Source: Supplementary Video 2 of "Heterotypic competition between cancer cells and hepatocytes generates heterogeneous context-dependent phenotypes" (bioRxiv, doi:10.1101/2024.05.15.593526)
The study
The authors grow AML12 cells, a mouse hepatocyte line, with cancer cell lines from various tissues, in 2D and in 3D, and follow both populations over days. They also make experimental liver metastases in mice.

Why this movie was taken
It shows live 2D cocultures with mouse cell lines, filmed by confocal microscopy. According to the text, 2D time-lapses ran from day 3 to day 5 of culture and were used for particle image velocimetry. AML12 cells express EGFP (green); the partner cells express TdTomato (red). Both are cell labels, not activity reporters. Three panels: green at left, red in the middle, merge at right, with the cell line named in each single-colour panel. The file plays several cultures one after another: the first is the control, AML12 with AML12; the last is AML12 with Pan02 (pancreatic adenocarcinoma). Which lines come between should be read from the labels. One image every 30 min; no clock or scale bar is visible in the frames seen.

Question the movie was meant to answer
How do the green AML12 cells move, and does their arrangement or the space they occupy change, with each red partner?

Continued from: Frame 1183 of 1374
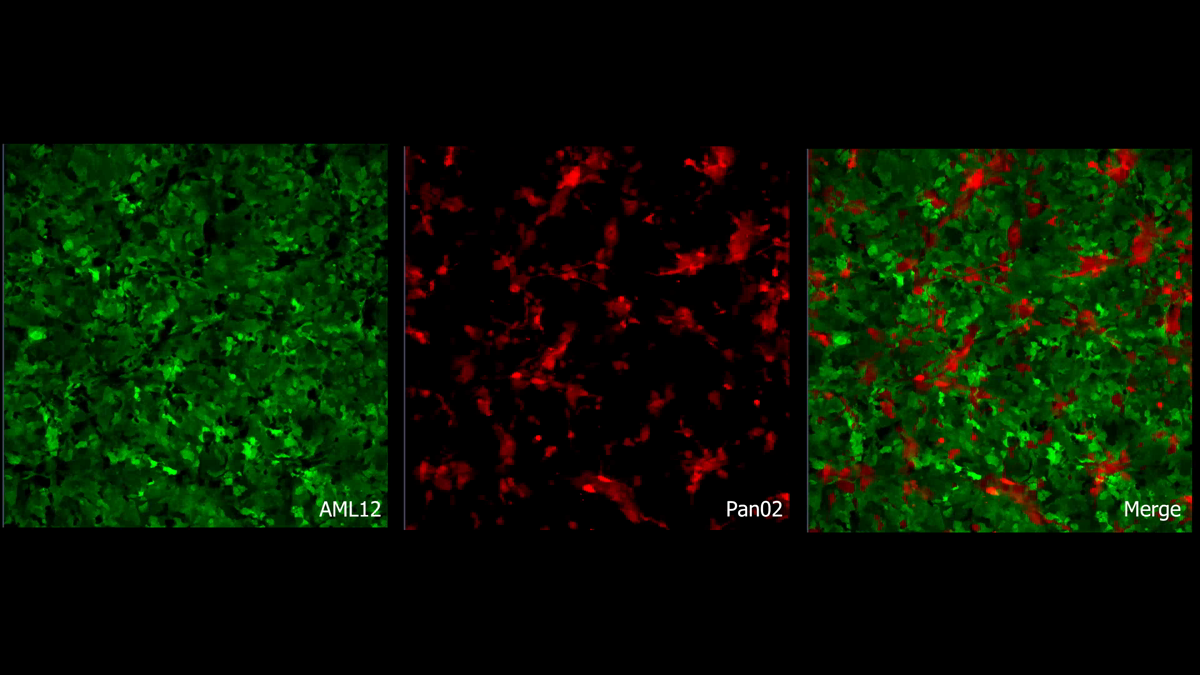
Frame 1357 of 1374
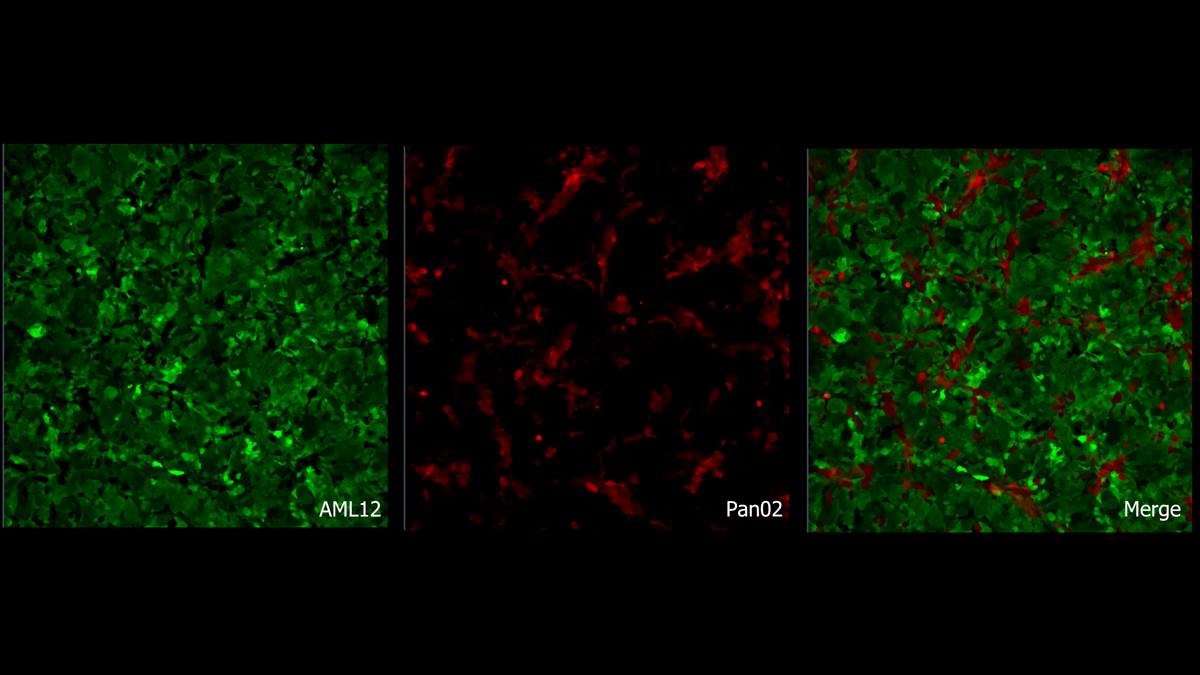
The AML12 sheet stays nearly continuous while Pan02 cells rearrange within it, becoming thinner and more stretched without forming broad patches or forcing the hepatocytes into cords. The clearest case is above the centre: an upright Pan02 cell narrows while smaller, separate Pan02 bodies below it straighten into line, and together they make a thin strand of several cells in near-single file, mostly in the first half of the interval. The strand fills the EGFP-free line between hepatocytes, so no separate cleft opens beside it. Just to its upper right, one compact Pan02 cell stretches into an oblique bar. Lining up in file and elongating favour protrusive movement between hepatocytes over colony contraction, although Pan02 cells could simply be settling along existing boundaries. AML12 cells show at most a slight shift toward Pan02 groups, unlike around the LLC hub.

Near the centre, one curved Pan02 group thins and separates into pieces, consistent with weak cohesion, though fading may hide thin connections. TdTomato dims broadly while most groups keep their places, so bleaching is likelier than widespread Pan02 loss. A small, rounded EGFP body appears partway through and later fades; it may be a dying or detaching AML12 cell, or one rounding for division, but no daughters can be identified.

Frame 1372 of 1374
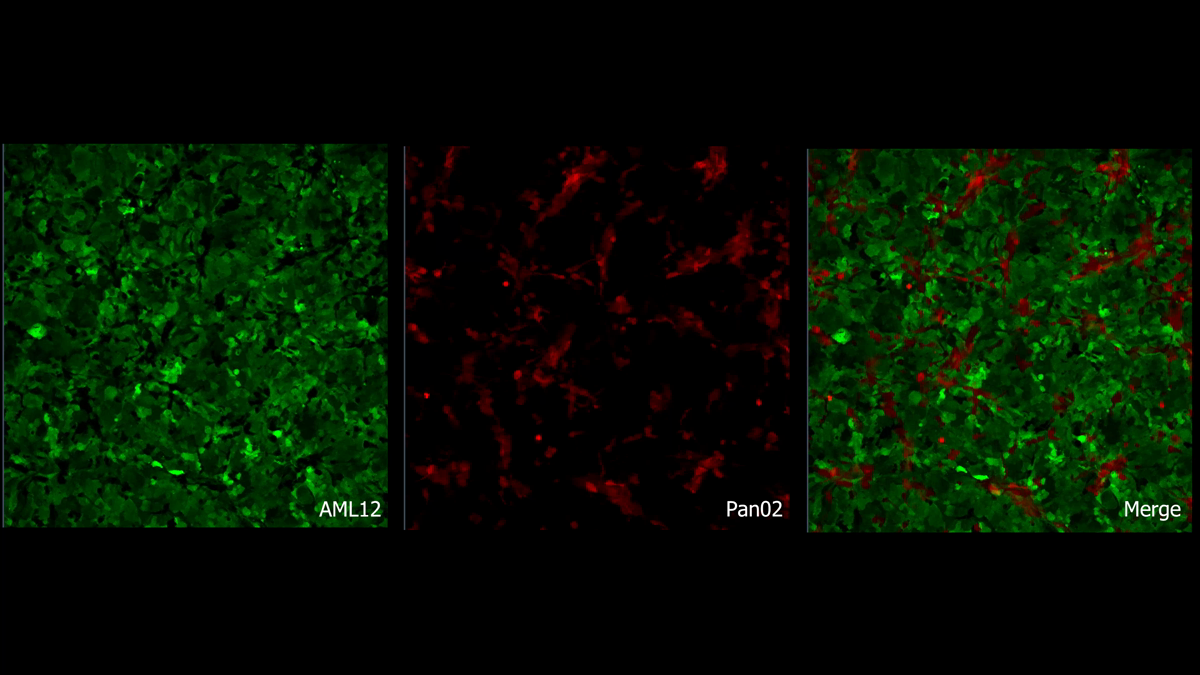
The AML12–Pan02 layer ends essentially unchanged over this short interval. The hepatocytes stay in a nearly continuous sheet, and the Pan02 cells remain scattered through it as thin, ragged groups. The Pan02 strand above the centre keeps its length and its single-file shape, with no clear advance of its lower tip, and the AML12 cells beside it neither close over it nor draw back. With two frames per image this is about 4 h, long enough for the larger changes seen early in this culture to begin to show, so the strand has probably stalled for now. This does not exclude slow migration, because motion here is close to the smallest that can be measured.

The compact, bright AML12 cluster near the centre and the small dark gaps also persist, so no new retraction or cell loss is evident. Hepatocyte junctions and substrate grip probably still bear whatever force the sparse Pan02 cells exert. Among the cultures seen, this sheet stays among the least disrupted, unlike the cords with B16 or the fragments with 4T1, but the smaller Pan02 area could explain that as readily as weaker pulling.

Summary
AML12 hepatocytes form a cohesive layer, shaped probably by the balance of actomyosin tension, junctions and substrate grip. Each culture fills about 192 frames, and step sizes alternate as expected if each image is held for two frames, so each runs about 48 h, matching day 3 to day 5.

With AML12 partners (frames 1–190), the populations stayed mixed and barely changed neighbours. Among 4T1 cells (199–388), EGFP hepatocytes were reduced to strands and pieces as rounded openings formed. With B16 (397–586), the hepatocytes drew into a mesh that coarsened early into thick nodes and thin cords, while B16 label drained from the pockets. Around CT26 islands (595–784), the sheet held while gaps slowly rounded and widened. LLC colonies (790–979) consolidated, and AML12 cells moved toward them and lined up as rays. MC38 islands (988–1162) reshaped modestly within a connected sheet. Sparse Pan02 cells (1183–1372) stretched and lined up between hepatocytes in a nearly intact sheet. In most cultures movement had fallen to between a quarter and a half of its early rate by the end.

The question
Largely answered for arrangement, partly for movement. AML12 arrangement depends on the partner: mixed and nearly static with AML12 (1–190), fragmented with 4T1 (199–373), cords with B16 (397–571), perforated sheets with CT26 and MC38 (595–784, 988–1162), radial alignment with LLC (790–964), and a nearly continuous sheet with Pan02 (1183–1357). Relative to the control, AML12 cells travel about ten times as far with B16, six times with LLC, and about twice with the others. With B16 they gather toward their own dense nodes; with LLC they stream together with the tumour cells toward colonies. After allowing for bleaching, EGFP area falls from about 70% to 50% of the field with 4T1 and 54% to 36% with B16, against 80% to 73% in the control. Much patterning precedes the first frame of each culture. Seeding ratio, bleaching, missing scale and one field per partner limit comparison; displacement, contraction and death remain unseparated.

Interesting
First, AML12 cells lose area without tumour cells visibly advancing into it. With 4T1, B16 and CT26, under a tenth of the lost EGFP area becomes newly tumour-labelled; much of it already carried tumour label, and openings dark in both labels grow with these lines and with LLC. This could mean retraction, thinning or death rather than frontal replacement. Moderately sure, since thresholds and bleaching matter; unsure the openings are bare. Test with transmitted light, z-stacks, death and membrane dyes, and myosin inhibition.

Second, AML12 cells move with LLC cells toward the consolidating colonies and align as rays over several cell lengths. Colony contraction may transmit force through the sheet or substrate. The shared movement and alignment are clear; the cause is uncertain. Test with traction force microscopy, laser cuts between hub and rays, and contractility inhibition in LLC cells alone.

Third, B16 label falls by about a third inside pockets but barely along AML12 cords, where elongated B16 cells lie. Hepatocyte cords, or matrix they deposit, may guide melanoma cells; thinning or loss within pockets could contribute. Test by tracking sparsely labelled B16 cells, staining fibronectin and collagen, and blocking integrins.

